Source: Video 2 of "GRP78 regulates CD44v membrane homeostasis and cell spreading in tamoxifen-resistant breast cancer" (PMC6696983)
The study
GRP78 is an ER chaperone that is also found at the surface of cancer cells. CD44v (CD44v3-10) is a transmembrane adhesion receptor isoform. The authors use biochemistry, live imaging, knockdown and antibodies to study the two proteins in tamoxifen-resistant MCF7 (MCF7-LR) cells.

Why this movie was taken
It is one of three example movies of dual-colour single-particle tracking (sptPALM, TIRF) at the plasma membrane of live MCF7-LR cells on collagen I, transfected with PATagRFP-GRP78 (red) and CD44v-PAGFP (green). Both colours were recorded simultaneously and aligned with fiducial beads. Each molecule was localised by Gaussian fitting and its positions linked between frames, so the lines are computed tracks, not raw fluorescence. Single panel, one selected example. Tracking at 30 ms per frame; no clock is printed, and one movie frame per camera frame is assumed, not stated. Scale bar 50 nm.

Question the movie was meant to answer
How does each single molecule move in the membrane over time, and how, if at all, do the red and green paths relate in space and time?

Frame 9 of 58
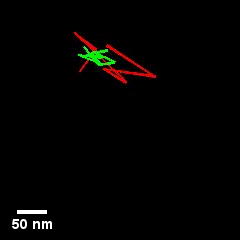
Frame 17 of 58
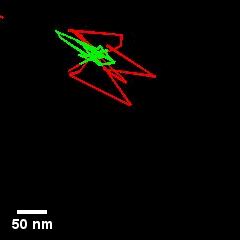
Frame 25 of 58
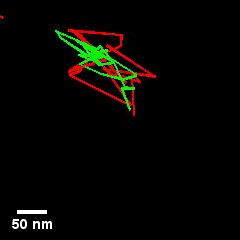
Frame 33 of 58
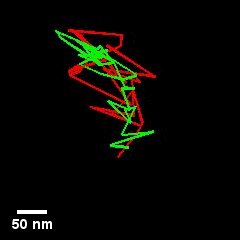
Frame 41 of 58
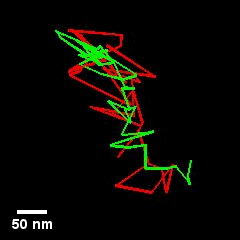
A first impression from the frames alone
CD44v's release follows a close meeting with GRP78, and its recapture follows their separation. Seen: GRP78 returns by frames 16-18 to a spot beside CD44v's first patch that it had visited at frames 9-10, and makes short steps there. CD44v comes within about 20 nm at frame 17. Over frames 18-20 CD44v makes three successive steps in one general direction, roughly 95 nm in total, skirting its old patch, while GRP78 moves the same way. Their ends stay near each other for most of the transit. GRP78 darts away from frame 37, is about 125 nm off at frame 40, and CD44v then dwells in a second patch from about frame 41. Inference: the order fits GRP78 association accompanying, or even causing, release of CD44v from an anchor, with loss of GRP78 allowing recapture. The notes describe the pattern but not this order as a possible mobility switch. There is only one release and one recapture. At frame 53 CD44v leaves its second patch before GRP78 arrives, which argues against GRP78 being required. The reverse cause is equally possible: CD44v that becomes free may simply be easier for GRP78 to follow.

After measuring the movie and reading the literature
GRP78–CD44v meeting as a CD44v release switch
In this one selected pair the two molecules stay closest while CD44v travels between two patches, but CD44v settles before GRP78 strays, its first exit is undone one step later, and neither order appears in the one other comparable movie, so the proposed release-and-recapture switch is not supported.

The proposed story is that GRP78 meets CD44v, CD44v is freed, and CD44v is caught again after GRP78 leaves. The tests that would establish cause (unselected pairs, swapped tracks, GRP78 depletion timed to switches) cannot be run here. The event-aligned test that could be run did not support it: four departures follow D of 28, 24, 31 and 40 nm (p=0.12), and three of four entries happen with GRP78 within 13 nm, the opposite of the claim.

I rebuilt both paths from newly drawn segments. Part of the pattern is there. The molecules are within 41 nm in 17 of 17 measured frames from 16 to 36, and CD44v moves 97 nm net at frames 18-20. Median distance is 42 nm in the first patch, 24 in transit and 51 in the second, and steps match in transit (0.66, 13 steps). The test that respects autocorrelation is borderline (p=0.054).

The order fails. GRP78 is beside the patch for one vertex, with no dwell. CD44v returns at frame 21 to a vertex it used at frame 14, then leaves at 22. It is within 30 nm of the second patch's centre at frame 36, with GRP78 8 nm away; GRP78 reaches 65-120 nm only at frames 39-40.

Precision limits everything. Figure 3G plots this pair with error circles that I read as about 35-47 nm (red) and 23-27 nm (green), and 35 of 51 frames lie at or below 46 nm. The second-patch mean offset, (-42, +24) nm, suggests real partial separation, but video 3 has offsets of similar size while its pair co-moves.

Video 3 is the only other comparable path. CD44v sets off with GRP78 86 nm away, distance does not fall, and CD44v settles with GRP78 near: 0 of 1 for the claim and for its reverse. Co-movement repeats there in transit (0.68) but continues after arrest (0.62, 0.32), so it is not a mark of the mobile state. Video 1 has no such path.

The best reading is one selected pair travelling together while CD44v alternates between held and free states, as described for CD44 without GRP78 (PMC7548125). The cause is inferred. The paper already reports co-diffusion, and its knockdown shows GRP78 level affects CD44v mobility, which leaves influence possible but not this timing. ER contact sites, raised in review, remain open.

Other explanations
1. GRP78 meeting releases CD44v and its loss permits recapture (first reader): 5%. For: D is 24 nm or less at f16-20; 3 of 4 departures follow D of 31 nm or less. Against: p=0.12; return at f21; 3 of 4 entries occur with GRP78 close; arrest before separation; V3 0 of 1; the f54 departure follows D of 147, 90 and 40 nm.
2. Reverse order, CD44v arrest loosens the pair: 6%. For: f36-40 order and patch-2 offset, 1 of 1 lasting arrest in this movie. Against: V3 0 of 1; after the f55 re-entry the mean offset shrinks to (-11, +12) nm (6 frames).
3. Unrelated molecules overlapping by selection: 12%. For: hand-picked pairs; patch-1 correlation 0.07. Against: correlations 0.66 and, in V3, 0.68.
4. Stage drift, linking to a different GRP78 molecule, or blink gaps creating the pattern: 7%. For: no red ink at f22-24. Against: drift would not produce single-step matched reversals in transit only. Not directly testable from drawn tracks.
ER-plasma-membrane contact as the shared structure, raised by a reviewer, is inside the best reading.

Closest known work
PMC6696983 (opened, source): same pair, co-diffusion, and GRP78-dependent CD44v mobility; no distance-versus-switch analysis found. PMC7548125 (opened): single CD44 alternates between tethered, confined and free states through cytoskeletal links, 33 Hz; same CD44 behaviour, but endothelial cells and no GRP78. PMC7060040 (not opened, abstract): KRas domains of about 70 nm and mobile states; different protein. PMC5539329 (not opened, abstract): mobility by subtrajectory relative to a partner; the kind of test needed. Searches for partner-driven CD44 release found none. Left as new: only the unproven timing of the patch-2 separation.

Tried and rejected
Rejected: GRP78 dwell at f16-18 (overlapping strokes); f17 as a unique approach (9 frames closer); departures specially preceded by closeness (p=0.12); entries preceded by separation (3 of 4 close). Not fully rejected: registration error. A constant shift does not fit this movie's transit, but V3 shows offsets of 20-40 nm. Hidden red ends as cause of transit closeness: unlikely (visible-only median 21 nm, frames classed by hand). Patch radius 45-60 nm: first three departures unchanged, the f53-54 one disappears at 60 nm and patch-2 entry moves to f35. V3 late ends are less certain; V3 exit frame f10 was chosen by eye. V1 new segments were viewed but not fitted.

